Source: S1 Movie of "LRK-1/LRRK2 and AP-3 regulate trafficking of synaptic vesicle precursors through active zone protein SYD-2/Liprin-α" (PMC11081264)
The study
The authors film fluorescently tagged synaptic vesicle and lysosomal proteins in touch receptor neurons of living worms, and compare wild type with mutants in sorting and transport genes to ask how these proteins are sorted and carried.

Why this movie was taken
It is the wild-type example for one pair of markers. It shows the process of a PLM touch neuron near its cell body in an anaesthetised L4 worm. SNG-1::GFP (green) marks a synaptic vesicle protein; CTNS-1::mCherry (red) marks a lysosomal cysteine transporter; overlap looks yellow. The colours were taken one after the other, so a moving particle may appear slightly offset between them. Single panel, 1.3 frames per second, 233 frames, about 3 min; no clock. The caption puts the cell body on the right, so anterograde would be leftward, but no cell body is obvious in the first and last frames. The scale bar reads "10 unit", probably 10 µm.

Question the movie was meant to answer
How do carriers of these two proteins move along the process, in which directions, and do the two proteins travel together or separately?

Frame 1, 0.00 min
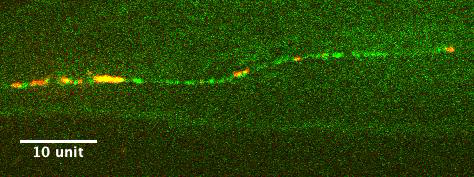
The PLM touch receptor neuron sends a long, thin process along the worm's body, and this stretch near its cell body is the route for membrane cargo leaving and returning. SNG-1, a synaptogyrin, is a membrane protein of synaptic vesicles; CTNS-1 is a cystine exporter of lysosomal membranes. From other work, synaptic vesicle carriers are assembled at or after the Golgi and depend on the kinesin-3 UNC-104 to travel outward (PMC5716593), while dynein brings cargo back. Whether lysosomal proteins share those carriers is disputed: joint transport was reported in fly and mouse axons, separate transport in another study of mammalian neurons (both in PMC7478246). The experiment asks which carriers hold one protein or both, and which way each moves in a wild-type neuron.

At the start, the process holds a mixed population. Many small, closely spaced puncta carry SNG-1 with little detectable CTNS-1, probably vesicle precursors. Fewer compartments contain CTNS-1, and most of these also show SNG-1, in varying proportion. They cluster toward the presumed distal end, where one bright compartment or unresolved group spans about 4 µm, with isolated ones closer to the presumed cell body. Partial offset between the markers could mean adjacent carriers or movement between the sequential exposures. A single frame cannot show which carriers are moving or parked.

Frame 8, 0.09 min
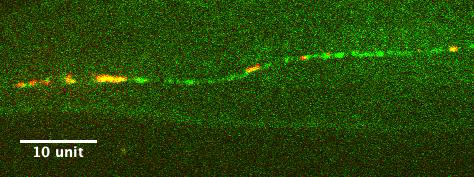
The process is carrying cargo among compartments that stay largely parked. One elongated compartment holding both SNG-1 and CTNS-1, midway along this stretch, holds its place for roughly half the interval, then advances about 1 µm toward the presumed cell body in the last few seconds. That exceeds the shift of up to about 0.5 µm shared by other compartments, which is probably the worm moving. This is probably one retrograde carrier or tethered neighbours, likely pulled by dynein. Nearer the cell body, a smaller mixed carrier first goes retrograde about 1.5 µm in 3 s, then pauses and turns outward before the end, so opposing motors probably take turns on one carrier.

The large distal compartment and its neighbours otherwise keep their spacing, so they are paused or trapped. Between them, small SNG-1 and CTNS-1 signals clear from a gap within seconds. One SNG-1 spot approaches the large compartment while the CTNS-1 signal closes on its distal neighbour, but both become hard to follow. SNG-1-only puncta rearrange along the middle of the process, implying faster traffic, though they are too crowded to assign directions.

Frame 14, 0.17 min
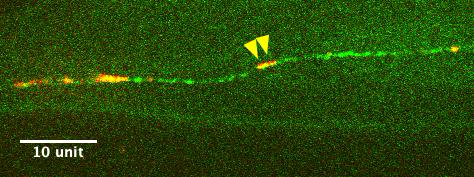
The neuron moves cargo both ways here, and two carriers that each hold SNG-1 and CTNS-1 meet midway along the process, where the authors' arrowheads mark the pair. The elongated retrograde carrier from the last interval creeps another 1–1.5 µm toward the presumed cell body, then nearly stalls. The smaller carrier that had just turned outward covers about 4 µm in under 5 s, with a pause of one to two seconds before a fast final run. Its markers overlap best during the pause, suggesting that one carrier holds both proteins. Its bursts fit kinesin-driven transport. Contact does not establish fusion.

A faint CTNS-1 spot without detectable SNG-1 leaves the neighbour beyond the large distal compartment and reaches that compartment's edge, going retrograde at nearly 1 µm/s, probably on dynein. It travels about 1 µm to one side of the line of the process, so it may follow the flank of a swelling or another structure, and it is weak evidence for CTNS-1 moving alone in this process. The large compartment and the carrier nearest the presumed cell body remain parked.

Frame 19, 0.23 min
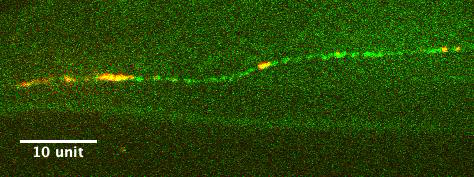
The two carriers that met midway along the process now draw into one compact compartment that still holds both SNG-1 and CTNS-1. Their combined length falls from about 2.6 to 1.7 µm, mainly because the cell-body-side carrier closes in, while the other hardly moves. This could be fusion or kiss-and-run contact between membranes, but two carriers lying closer than the microscope can separate would look the same, so fusion remains unproven.

The parked compartment nearest the presumed cell body gives the opposite picture. After holding still, it resolves into two spots, both carrying SNG-1 and CTNS-1: one stays, while the other jumps about 1.3 µm anterograde within roughly a second, then stalls. Either the compartment split or an outbound carrier left after overlapping it. The rapid jump is probably kinesin-driven and shows that lysosomal cargo can leave alongside SNG-1. The large distal compartment stays parked apart from the shared drift.

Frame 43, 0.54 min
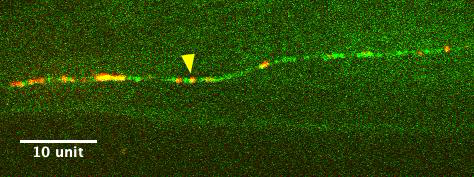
The neuron now carries the compact SNG-1/CTNS-1 compartment outward, then its cargo divides between opposite directions. The compartment runs anterograde about 5 µm in 7 s, slowing and stretching, so its two carriers were probably tethered or fused, with kinesin winning. By 0.39 min two parts are resolved, both with both markers. One returns toward the presumed cell body, about 4 µm in 9 s, probably on dynein; the other stays distal. A small mixed spot already lay just ahead, so these need not be clean fragments.

The large distal compartment releases cargo. Two mixed carriers leave its near end, one as the interval opens and one by 0.35 min, and travel 6–8 µm retrograde, so this store is not simply a trap.

Near the presumed cell body, the fainter, proximal member of the pair runs outward past the brighter one, about 5 µm in 3 s, and halts with both markers. Within seconds an SNG-1 spot moves on outward while the CTNS-1 stays. This could be sorting of the two proteins, or the parting of two carriers that had overlapped.

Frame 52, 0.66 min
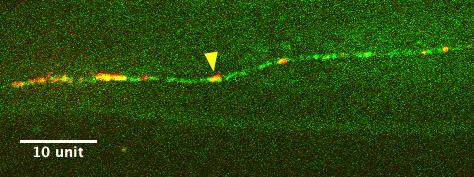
The neuron passes mixed SNG-1/CTNS-1 carriers through one another in opposite directions. An outbound carrier meets the two carriers released by the large compartment as they return; the signals overlap at about 0.57 min and are resolved again by 0.59 min. The outbound one covers about 8 µm in 7 s at roughly 1 µm/s before and after the overlap, ending about 2.5 µm short of the large parked compartment. Carriers were coming from both sides and this one hardly changes pace, so crossing with opposite motors explains this better than fusion and fission. It looks CTNS-1-rich, with weaker SNG-1, partly because the two markers were exposed in turn.

The marked carrier returns about 3 µm toward the presumed cell body, probably on dynein, closes on another CTNS-1 carrier ahead, and forms one compact compartment with it by 0.66 min. Contact, tethering and fusion remain possible.

The SNG-1 spot that parted from CTNS-1 runs about 3–4 µm outward with no CTNS-1 above that of parked SNG-1 puncta, so SNG-1 can travel without the lysosomal protein. The earlier retrograde carrier keeps both markers but slows, gaining about 2.4 µm in 7 s.

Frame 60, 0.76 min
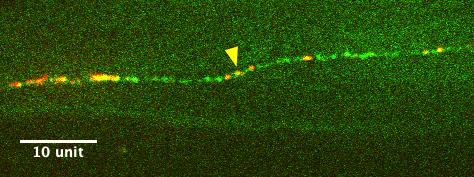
The neuron spreads its compacted SNG-1/CTNS-1 compartment into three carriers, and all three head back toward the presumed cell body. The compartment lengthens, shows two parts by 0.70 min and three by 0.71 min, with the rear part almost stationary while the others advance. The three then move retrograde as a train, covering about 2 µm in 3 s and staying roughly 1.5 µm apart, so they are probably hauled by dynein, separately at similar speeds or joined by a thin tether. Three returning carriers had converged here just before, so this is probably the separation of carriers that overlapped; fission is not needed. All keep some of both markers, in varying ratios.

The carrier ahead picks up speed, returning 3–4 µm in 6 s with both markers. The outbound spot reaches the large parked compartment at about 0.67 min, briefly extending its near end, then can no longer be resolved from it, so the store probably takes up cargo as well as releasing it. The pair nearest the presumed cell body draws about 1 µm closer.

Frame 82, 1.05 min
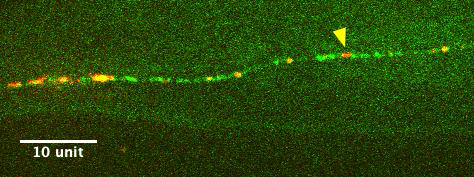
The neuron passes an SNG-1-only carrier outward through returning mixed ones. This bright spot, probably the one that left CTNS-1 behind at 0.5 min, travels about 9 µm anterograde. It overlaps the carrier nearer the cell body near 0.85 min, just as that carrier, after returning about 3 µm, jumps back outward about 2 µm, then resumes its return. A brief tug by the passing carrier or its own opposing motors could cause this. The SNG-1 spot then passes the former train leader at about 0.97 min and parks about 2 µm beyond it. These crossings show that overlap need not mean fusion.

The two rear members of the train compact into one compartment by 0.81 min, which by 0.91 min resolves into a CTNS-1-rich distal part and a proximal part with more SNG-1. The distal part runs outward about 4 µm in 4 s, a kinesin-like speed, and stalls with both markers visible, so its early CTNS-1 bias may reflect the sequential exposures. The proximal part hardly moves.

The train's leader returns alone, about 5 µm by 1.00 min, then pauses. By 1.05 min the carrier nearer the cell body clears a parked SNG-1 patch, so that overlap was probably superposition.

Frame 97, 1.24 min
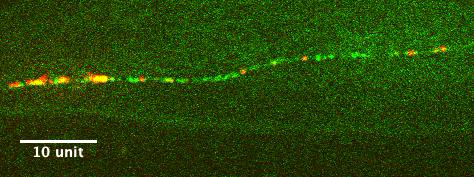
The neuron returns its leading mixed carrier toward the presumed cell body while nearby cargo goes outward. The marked carrier covers about 8 µm in 11 s without another obvious reversal, probably on dynein. It stays CTNS-1-rich, and a weaker SNG-1 signal keeps pace with it, while parked SNG-1 puncta stay behind as it advances; its varying overlap is therefore partly passage past separate carriers. The former train leader, about 7 µm distal, pauses for some 4 s, then also returns about 2 µm, away from the SNG-1 spot that had passed it and still sits parked.

The outbound spot that had stalled resumes anterograde movement, fast enough for kinesin, before slowing about 4 µm from the large compartment. A second, fainter mixed spot follows about 3 µm behind and also stops; fission or a separate carrier could explain it. The proximal product of the last division hardly moves and now looks CTNS-1-rich, perhaps because overlapping SNG-1 moved away. The compartments at both ends remain parked.

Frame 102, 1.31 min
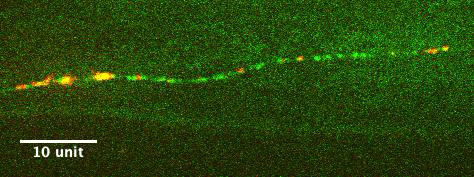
The neuron brings the leading retrograde carrier up to the parked pair nearest the presumed cell body, where it stops. After barely moving for about 1 s, this mixed, CTNS-1-rich carrier covers nearly 3 µm at just over 1 µm/s, probably on dynein. By 1.29 min it can no longer be resolved from the pair's distal member, and the proximal member stays in place. Contact, tethering and fusion look alike here.

The parked SNG-1 spot resumes its outward trip, moving about 2 µm in under 2 s, a kinesin-like speed, and leaves a weak spot with both markers where it had sat. Either it shed the remainder or it had been parked on another carrier. The former train leader slips less than 1 µm outward, then stalls.

In the distal cluster, a small mixed spot moves about 2 µm retrograde into the neighbour of the large parked compartment, and the two are no longer distinct by 1.28 min, through overlap, contact or fusion. The large compartment itself remains parked apart from a small shift of the tissue.

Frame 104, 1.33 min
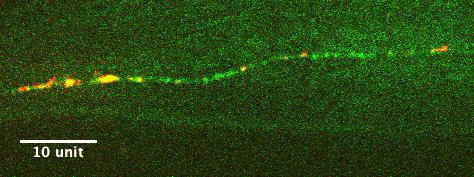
The worm twitches slightly, and this carries the distal part of the process, parked cargo included, roughly 0.5–1 µm toward the presumed cell body. At the stalled outbound carrier about 4 µm short of the large compartment, which the authors' arrowhead marks just before, CTNS-1 slides from beside a parked SNG-1 punctum onto it. A faint extra spot holding both markers appears on its far side in one frame only. Because the tissue moves and the markers are exposed in turn, this is better read as shifting overlap than as fission.

Midway, the outbound SNG-1 carrier reaches the CTNS-1-rich product of the last division and the two overlap, so that product briefly looks evenly mixed.

In the distal cluster, a CTNS-1 spot without detectable SNG-1 comes off the cell-body side of the mixed neighbour and stays about 1–1.5 µm away. It may be a carrier that had only overlapped, or CTNS-1 leaving after a mixed spot arrived.

Near the presumed cell body, the distal member of the pair closes on the steady proximal one until they are unresolved, so contact is likely but fusion unproven.

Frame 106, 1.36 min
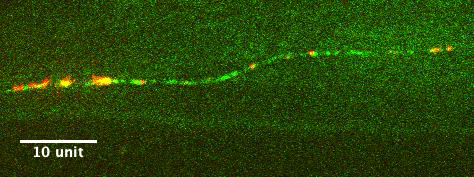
The neuron lets two carriers pass midway: the outbound SNG-1 carrier emerges on the distal side of the CTNS-1-rich product of the last division, which now goes the other way. Their markers separate cleanly and each continues at about 1 µm/s, so kinesin- and dynein-like traffic crosses here without any lasting exchange that can be seen. The former train leader also advances roughly 1 µm retrograde, probably on dynein, and SNG-1 puncta just ahead of it barely move as it reaches them.

The pair near the presumed cell body stretches, then resolves into two spots about 2 µm apart, both with both markers, which argues against lasting fusion.

At the stalled outbound carrier, CTNS-1 is again mainly at its cell-body end beside the parked SNG-1 punctum, as expected for two neighbours shifted by the twitch. In the distal cluster, the separate CTNS-1 spot becomes indistinct beside its neighbour. The large compartment stays parked; the cluster's shared shift is the tissue relaxing back, which could also offset its markers.

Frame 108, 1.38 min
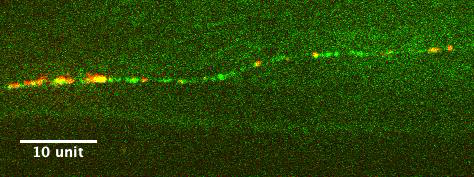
The neuron now draws a CTNS-1 spot away from SNG-1 at the stalled outbound carrier. The CTNS-1 holds its place, then edges toward the presumed cell body, while the SNG-1-rich part shifts distally with its surroundings, widening their gap from about 0.9 to 1.6 µm. This suggests separate neighbouring carriers, the CTNS-1 one perhaps pulled by dynein, although uneven fission remains possible.

In the distal cluster, a CTNS-1-rich spot with some SNG-1 reappears about 1.3 µm on the cell-body side of the mixed neighbour. Its earlier loss from view was therefore probably overlap, not fusion. The large compartment stays parked apart from tissue drift.

Retrograde traffic remains intermittent: the proximal product of the last division pauses, then gains about 0.7 µm with both markers, while the former train leader gains less than half a micrometre and stalls against SNG-1 puncta that hardly move. The pair near the presumed cell body stays resolved, again arguing against lasting fusion.

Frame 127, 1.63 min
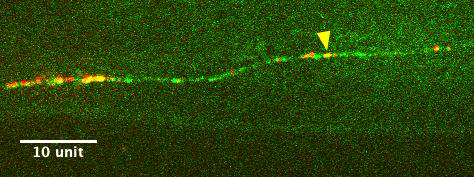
The neuron sends a carrier with both SNG-1 and CTNS-1 outward from the pair near the presumed cell body. Both members first edge distally; the proximal one then stops, while the other runs anterograde about 12 µm in 10 s. That steady 1.2 µm/s suggests a kinesin. A weak SNG-1 signal keeps pace, slightly behind because the markers were exposed in turn, so the carrier probably holds both. A faint spot also appears proximal to the remaining member, origin unclear.

Meanwhile, the former train leader reverses outward, leaving SNG-1 puncta in place, and by 1.55 min is unresolved from the returning proximal product. They soon resolve again about 1 µm apart and return together about 2 µm, which hints at a tether, probably under dynein. By 1.63 min the outbound carrier, at the arrowhead, lies about 2 µm away with SNG-1 between them.

The separated CTNS-1 spot resolves into two at 1.44 min. The brighter part lingers on the SNG-1 punctum, then runs outward to the large parked compartment. A faint part with weak SNG-1 goes the other way, about 10 µm retrograde. The outbound SNG-1-only carrier gains about 6 µm.

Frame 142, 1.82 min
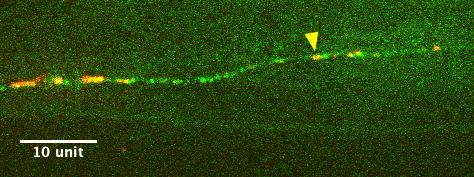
The neuron brings the outbound carrier and the returning compartment together, then separates them again. They close from both sides into one compact SNG-1/CTNS-1 compartment at 1.66 min, which stretches within about 2 s and resolves into two by 1.73 min. The distal part keeps both markers, edging about 1 µm toward the presumed cell body and back. The proximal part looks CTNS-1-rich as it returns 3–4 µm in about 8 s, speeding up at the end, probably on dynein; its later SNG-1 overlap may come from puncta it reaches. The carriers could have touched and reversed, passed each other, or fused and divided. Because their identities are lost during overlap, exchange cannot be judged.

The large compartment again releases cargo, this time both ways. An SNG-1 spot without clear CTNS-1 leaves its distal end and parks about 2.5 µm away, beside the neighbour, while a carrier with CTNS-1 emerges about 3 µm on the cell-body side, beside a parked SNG-1 punctum. An SNG-1-only spot in the distal half also runs 3 µm outward in 4 s, then parks. The faint spot beyond the remaining parked member moves toward the presumed cell body and is lost from view.

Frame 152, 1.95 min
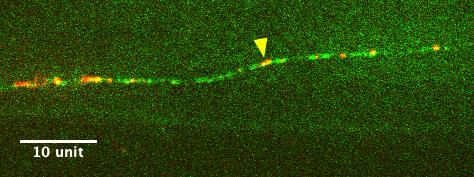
The neuron now sends the distal product of the last separation outward. The carrier covers nearly 7 µm in 8 s, slowly at first, then with faster runs around a brief pause, probably on a kinesin. It looks CTNS-1-rich after leaving one SNG-1 patch, then mixed again on reaching the next, which it passes by the end. Much of its changing SNG-1 overlap is therefore probably superposition. A faint CTNS-1 spot lay just ahead, so the final mixed compartment may include both.

A small mixed spot behind it probably follows outward about 3 µm, then stalls. The returning proximal product advances 1–1.5 µm, then resolves into two: one part keeps both markers and edges toward the presumed cell body, while a CTNS-1-rich part goes about 2 µm outward. Fission or separation of neighbours would fit.

The carrier that emerged from the large parked compartment passes the SNG-1 punctum beside it and goes about 2.5 µm farther retrograde, then turns back outward before the end, leaving SNG-1 behind. A second CTNS-1-rich spot comes out about 1 µm from the compartment and waits there. The remaining member near the presumed cell body stays put.

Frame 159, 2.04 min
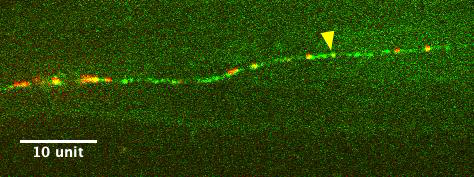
The neuron brings two CTNS-1 carriers together from opposite sides, then separates them. The CTNS-1-rich part released outward in the last interval meets the small stalled spot, now moving toward the presumed cell body, at about 1.98 min. They form one mixed spot at the arrowhead, then resolve into two. One continues outward, keeping about 1.3 µm/s before stopping; the other stalls at the meeting point, with more SNG-1 than CTNS-1. The outbound speed hardly changes, so passing with opposite motors fits well, though brief fusion and fission remains possible.

The earlier outbound carrier stretches, compacts by 2.02 min, then divides or separates. A CTNS-1-rich part runs distally at roughly 1.6 µm/s, probably on kinesin, leaving a mixed part almost still.

Near the presumed cell body, the mixed carrier returns about 3 µm, while the long-parked member edges about 1 µm outward, more than the tissue drift. Distally, CTNS-1 probably returns to the large parked compartment, leaving SNG-1 behind.

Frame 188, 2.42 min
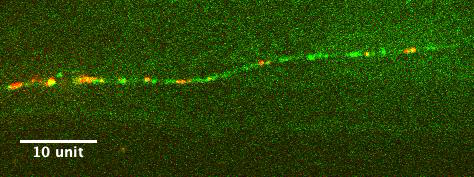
The neuron sends several mixed carriers outward, while the two nearest the presumed cell body meet, part and meet again. Those two come together by 2.11 min, resolve with both markers, separate by about 4.5 µm as one moves proximally, then draw to about 1 µm apart. This repeated rejoining fits opposing motors or a tether; fusion remains unproven.

Midway along the process, the elongated CTNS-1-rich carrier first edges proximally, then runs about 8 µm outward in 5–6 s, near 1.5 µm/s. It stops on SNG-1 puncta and shuttles back and forth over 1–2 µm, as if opposing motors take turns. At the arrowhead, a carrier reverses proximally into an SNG-1 patch, pauses, then goes outward about 9 µm in 12 s, slowing as it goes. It clears the patch with both markers, so some SNG-1 probably traveled with it while most stayed behind.

The large compartment stays in place but gives up another carrier. A mixed spot beside it returns to its edge near 2.16 min, then leaves and travels about 5 µm retrograde, probably on dynein, passing over a parked SNG-1 punctum that it leaves behind.

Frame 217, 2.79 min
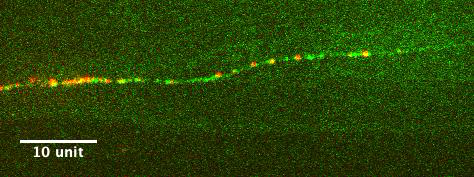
The neuron fills the middle of its process from both ends. From the cell-body side, a carrier holding both SNG-1 and CTNS-1 leaves the pair and goes about 6 µm outward before stalling in an SNG-1 patch. Another runs ahead about 14 µm in 16 s, perhaps on UNC-104, then turns back about 2 µm. From the distal side, the mixed carrier that had been shuttling returns about 9–10 µm in 22 s, probably on dynein. Near 2.55 min its elongated signal resolves into two, and a slower mixed carrier follows behind. By the end, several CTNS-1 carriers with varying SNG-1 occupy a stretch that had held one.

The CTNS-1-rich carrier midway runs outward about 3 µm, then creeps back about 4 µm, suggesting dynein takes over. Nearer the large compartment, the mixed carrier returns about 3 µm, reverses and goes nearly 7 µm outward. It passes one parked SNG-1 punctum and ends on another, so some apparent co-transport is superposition.

The large compartment lengthens distally from about 3 to over 4 µm near 2.55 min, just after CTNS-1 spots appear between it and its steady neighbour, so it probably gathered cargo. The most distal compartment moves outward and partly leaves view.

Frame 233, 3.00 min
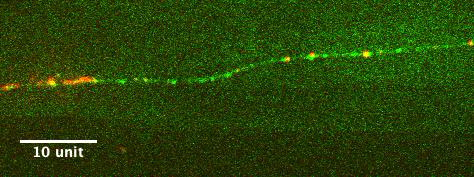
The neuron clears its mid-process by sending one carrier outward and returning others toward the presumed cell body. A CTNS-1-rich carrier runs anterograde about 9 µm in under 7 s, a speed suggesting a kinesin such as UNC-104, before it is lost near the large parked compartment. Meanwhile, a mixed carrier goes retrograde about 9 µm in 12 s, probably on dynein, outpaces SNG-1 puncta that hardly move, and by 3.00 min is unresolved from the long-parked mixed carrier.

Behind it, two carriers first return together; then the proximal one stalls while the CTNS-1-rich distal one catches up, overlaps it at 2.94 min and emerges ahead. The slower one stays put with more SNG-1, so overtaking explains this better than fusion and fission, and some earlier apparent merge-and-divide events may be passing too.

A CTNS-1-rich carrier appears at the presumed cell-body end in the last frame, perhaps newly outbound. SNG-1 remains along the cleared stretch, so much of it is carried or parked separately from CTNS-1.

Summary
The PLM neuron carries SNG-1 and CTNS-1 through a process that holds both parked and moving compartments. SNG-1-only puncta, probably vesicle precursors, line it throughout; many stay put as other carriers pass, but some run. Fewer carriers hold CTNS-1, most with some SNG-1. They move both ways, often at about 1 µm/s, with pauses and reversals that fit a kinesin alternating with dynein; neither motor was tested here. UNC-104 is one candidate, but a CTNS-1 compartment still runs outward in the authors' unc-104(e1265tb120) movie, so another kinesin may help.

From 0.17 to 0.59 min, two mixed carriers met midway, ran outward about 5 µm together and parted. The large distal compartment meanwhile released two mixed carriers, which crossed outbound cargo on their way back. An SNG-1 spot left CTNS-1 behind near 0.5 min and, with pauses, probably ran over 30 µm outward by 1.7 min, passing returning carriers. By 1.63 min, a member of the pair near the presumed cell body had run about 12 µm outward. Meetings and separations continued to the end, when the mid-process partly cleared in both directions. A brief twitch near 1.33 min shifted the distal part.

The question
The movie answers partly. Directions are clear if the cell body lies where the caption says: CTNS-1 carriers, most of them mixed, move both ways and some reverse. Co-transport is well supported: once parked puncta are discounted, an SNG-1 signal keeps pace with most running CTNS-1 carriers, as in the 9 µm return before 3.00 min, though it is weak in the 12 µm outward run. It trails slightly in both directions, as expected from exposures taken in turn, so fast carriers look more CTNS-1-rich than they are. SNG-1 also travels alone, shown best by the outward run at 0.5–0.65 min and the crossing at 1.33–1.36 min. Evidence for CTNS-1 alone is weaker: the faint spot at 0.17 min runs beside the line of the process. Most small SNG-1 carriers are too crowded to follow, and exact cargo ratios stay unresolved.

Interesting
1. Mixed carriers repeatedly meet and part (0.23–0.76, 1.66–1.73, 2.11–2.42 min). Membranes may fuse and divide, but straight crossings at 0.57 and 1.33–1.36 min and the probable overtaking at 2.94 min show that passing explains some cases. Confidence in fusion is low. Photoconverting one carrier and imaging both markers simultaneously and faster would show whether cargo transfers.

2. The large distal compartment exchanges cargo. Mixed carriers leave it (from 0.22 and 0.35 min, and from 2.16 min), outbound ones reach it (0.67, 1.56 min), and an SNG-1 spot leaves alone at 1.64 min; it lengthens at 2.55 min. It may be a local sorting or storage site holding several organelles. Confidence in exchange is fairly high, in sorting low. Photobleaching would measure exchange, and correlative electron microscopy would show its structure.

3. Carriers sometimes stall at SNG-1 patches (1.38, 2.79 min) yet pass others. Crowding, actin or microtubule ends could cause pausing; in other work on these neurons, stalled vesicles and actin-rich sites slow transport. Confidence is low to moderate, because overlap with the patches can be chance. Co-imaging actin and microtubule ends, then disturbing each, would test this.

